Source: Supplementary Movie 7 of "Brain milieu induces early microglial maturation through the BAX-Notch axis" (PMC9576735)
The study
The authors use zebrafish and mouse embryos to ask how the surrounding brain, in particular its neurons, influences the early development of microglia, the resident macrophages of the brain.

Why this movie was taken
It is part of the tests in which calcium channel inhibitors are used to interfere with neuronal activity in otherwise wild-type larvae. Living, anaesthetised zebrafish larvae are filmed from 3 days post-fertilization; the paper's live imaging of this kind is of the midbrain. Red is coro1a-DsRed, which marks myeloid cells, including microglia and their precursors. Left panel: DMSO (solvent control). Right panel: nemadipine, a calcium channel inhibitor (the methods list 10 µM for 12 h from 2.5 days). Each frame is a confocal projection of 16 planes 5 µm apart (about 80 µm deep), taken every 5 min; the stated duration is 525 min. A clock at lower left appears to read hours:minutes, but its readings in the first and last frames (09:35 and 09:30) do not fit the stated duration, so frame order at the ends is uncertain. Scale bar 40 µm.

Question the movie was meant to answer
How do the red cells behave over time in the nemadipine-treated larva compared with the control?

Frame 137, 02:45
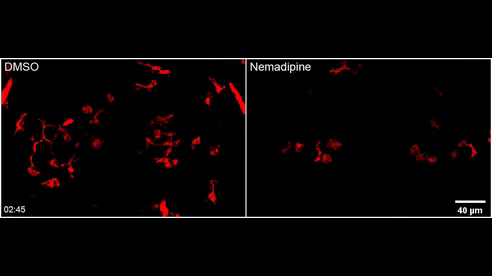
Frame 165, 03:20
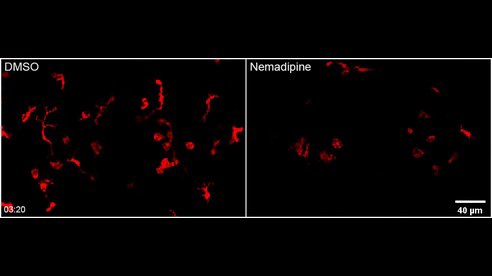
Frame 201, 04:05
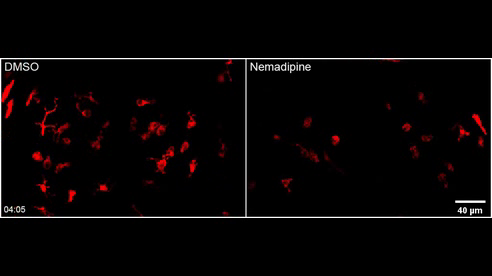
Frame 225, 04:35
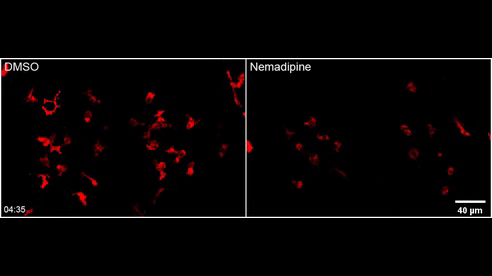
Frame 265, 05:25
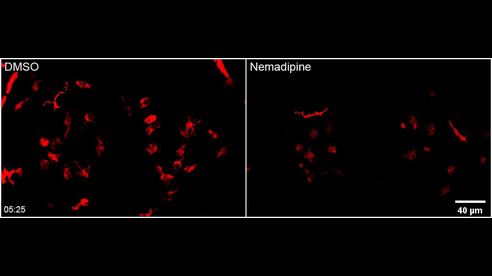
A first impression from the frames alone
The branched cell's arms form Y-junctions and near-rings as if following borders of a polygonal sheet. At 02:45-02:55 the arms meet in open Y-junctions with segments of roughly 13-17 µm. They make a nearly closed ring of about 20 µm at 04:35 and another of about 17 µm at 05:55-06:00, close to an earlier site. Similar unit sizes at different times suggest the processes run along existing boundaries. The notes guess spaces around neurons. These rings are large for single small tectal neurons, and the cell looks flat, so borders of flat epidermal, meningeal or ependymal cells are another possibility: the cell could lie above the brain within the 80 µm projection. If so, it is a surface macrophage rather than a microglial precursor and should be left out of the comparison.

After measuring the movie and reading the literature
A branched immune cell redraws part of a ring
In one living zebrafish larva, one thin branched immune cell kept its branch points in place for 80 to 175 minutes and, in one case, withdrew the left and lower sides of a nearly closed ring about 13 µm wide and later regrew them at the same site; what holds the shape is not known.

No membrane marker or z planes exist in this file, so whether the arms follow cell borders, and in which layer, cannot be tested here. A search by eye for the same behaviour in Movies 1 and 3 found none, and a branched cell in the nemadipine panel drew no ring. All that follows concerns one cell in one larva.

What is seen is still distinctive. The cell keeps its branch points: four of four nodes stay bright at the same pixels for at least 80 to 175 minutes. Its thick part shifts along lines that the arms had already drawn. At 265-275 minutes the arms form a nearly closed ring. Its left and lower sides then go dark for about 40 minutes while the right side never leaves, and at 350-375 minutes they return, the lower side unsteadily. The fitted centres agree within about 2 pixels and the mean diameter is about 13 µm both times. The first reader's two rings of 20 and 17 µm are therefore one smaller site, redrawn in part, once. Both rings keep a gap.

Does the cell prefer its old paths? By length, 35-36% of new arm fell on vacated path, against 10-11% for rotated pieces. But only 5 of 11 segments, or 4 of 13 at a higher threshold, lay mostly on old path, and brief dimming may account for some. Other measurements do not help. Junction angles centre on 118° but include T shapes, and blur favours that value. The ring centre stayed empty for 540 minutes, but so did 3.4% of nearby spots. The ring search hit this site 8 times of 27, but it also hit other sites repeatedly. Neighbouring cells moved 5 to 11 pixels and give no drift reference.

My reading, inferred, is that fixed unlabelled neighbours shape the arms (about even odds). Thin invisible tethers that are refilled are a serious rival, the more so because one side of the ring never left. The ring is wider than single neurons appear, yet several neurons could fit, so a surface cell is possible and not shown. Leaving the cell out of the comparison would be a precaution, not a conclusion.

The paper uses the movie for motility only; Fig. 1c has ramified cells essentially absent at 3 dpf, and Supplementary Fig. 6j does not reveal whether this cell was tracked. The Fig. 5 image was not opened. The nearest work opened describes adult Langerhans cells steering around keratinocytes; what remains new is one partial redrawing in a larva. Original z planes and a membrane marker would decide.

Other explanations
1. Invisible thin tethers stay behind and are refilled: about 30%. Fits the return of two sides next to a side that never left. Against: intensities fall to about 0, but compressed 8-bit frames cannot exclude tethers.
2. Chance, or shape set by the cell itself (branching habit): about 15%. Against: rotation control. For: most new growth is on new ground, and ring hits recur at other sites.
3. Overlap of two cells in projection, or dimming through focus change: about 5%. Overlap unlikely for the first ring, which stands alone; possible from about 370 min. Dimming could mimic short retractions such as the fork at 305-310, less easily the 40-min loss of the left side while the right side stayed bright.
4. Repeated frames: excluded, each time point differs. Whole-field drift does not create a redrawing at the same pixels.
5. Rim of a phagocytic vacuole: unlikely, since separate arms with free ends and outward spurs form the outline.

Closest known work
Nearest opened: PMC12516128 (passages), Langerhans cells in adult zebrafish scale epidermis steering around keratinocytes as obstacles, body pausing while dendrites extend and retract. Same: branched macrophage in a packed tissue. Left as new: one 3 dpf cell regrowing two sides of a ring at the same site, with no layer or cause shown.
PMC7237208 (passages): branched skin macrophages around 20-22 dpf, arms extending and retracting in place; later stage, no path re-use in the passages read.
PMC6234749: 72 hpf trunk epidermis, mainly hexagonal and pentagonal outer cells; no macrophages, no diameter obtained.
PMC4169241 (passages): dorsal head periderm; no size found.
PMC12889812 (abstract only): neutrophils pushing between epithelial cells in larval zebrafish.
Herbomel 2001 on early macrophages entering epidermis is recalled, not opened.

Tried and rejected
Segmentation without position limits leaked into neighbours; limits were then set by hand, a possible source of bias. Whole-movie projection fills the territory and shows no lattice. Ring fit fails at 280 min, when open. First ring search returned nothing; the faster one is unspecific, also hitting clock digits. Neighbour drift as depth or drift reference failed, since the cells move. Brightness as depth cue rejected for saturation. No repeat seen in Movies 1 and 3. Corrected from my earlier draft: the drift values, the dark intervals of the ring sides, and the node durations.

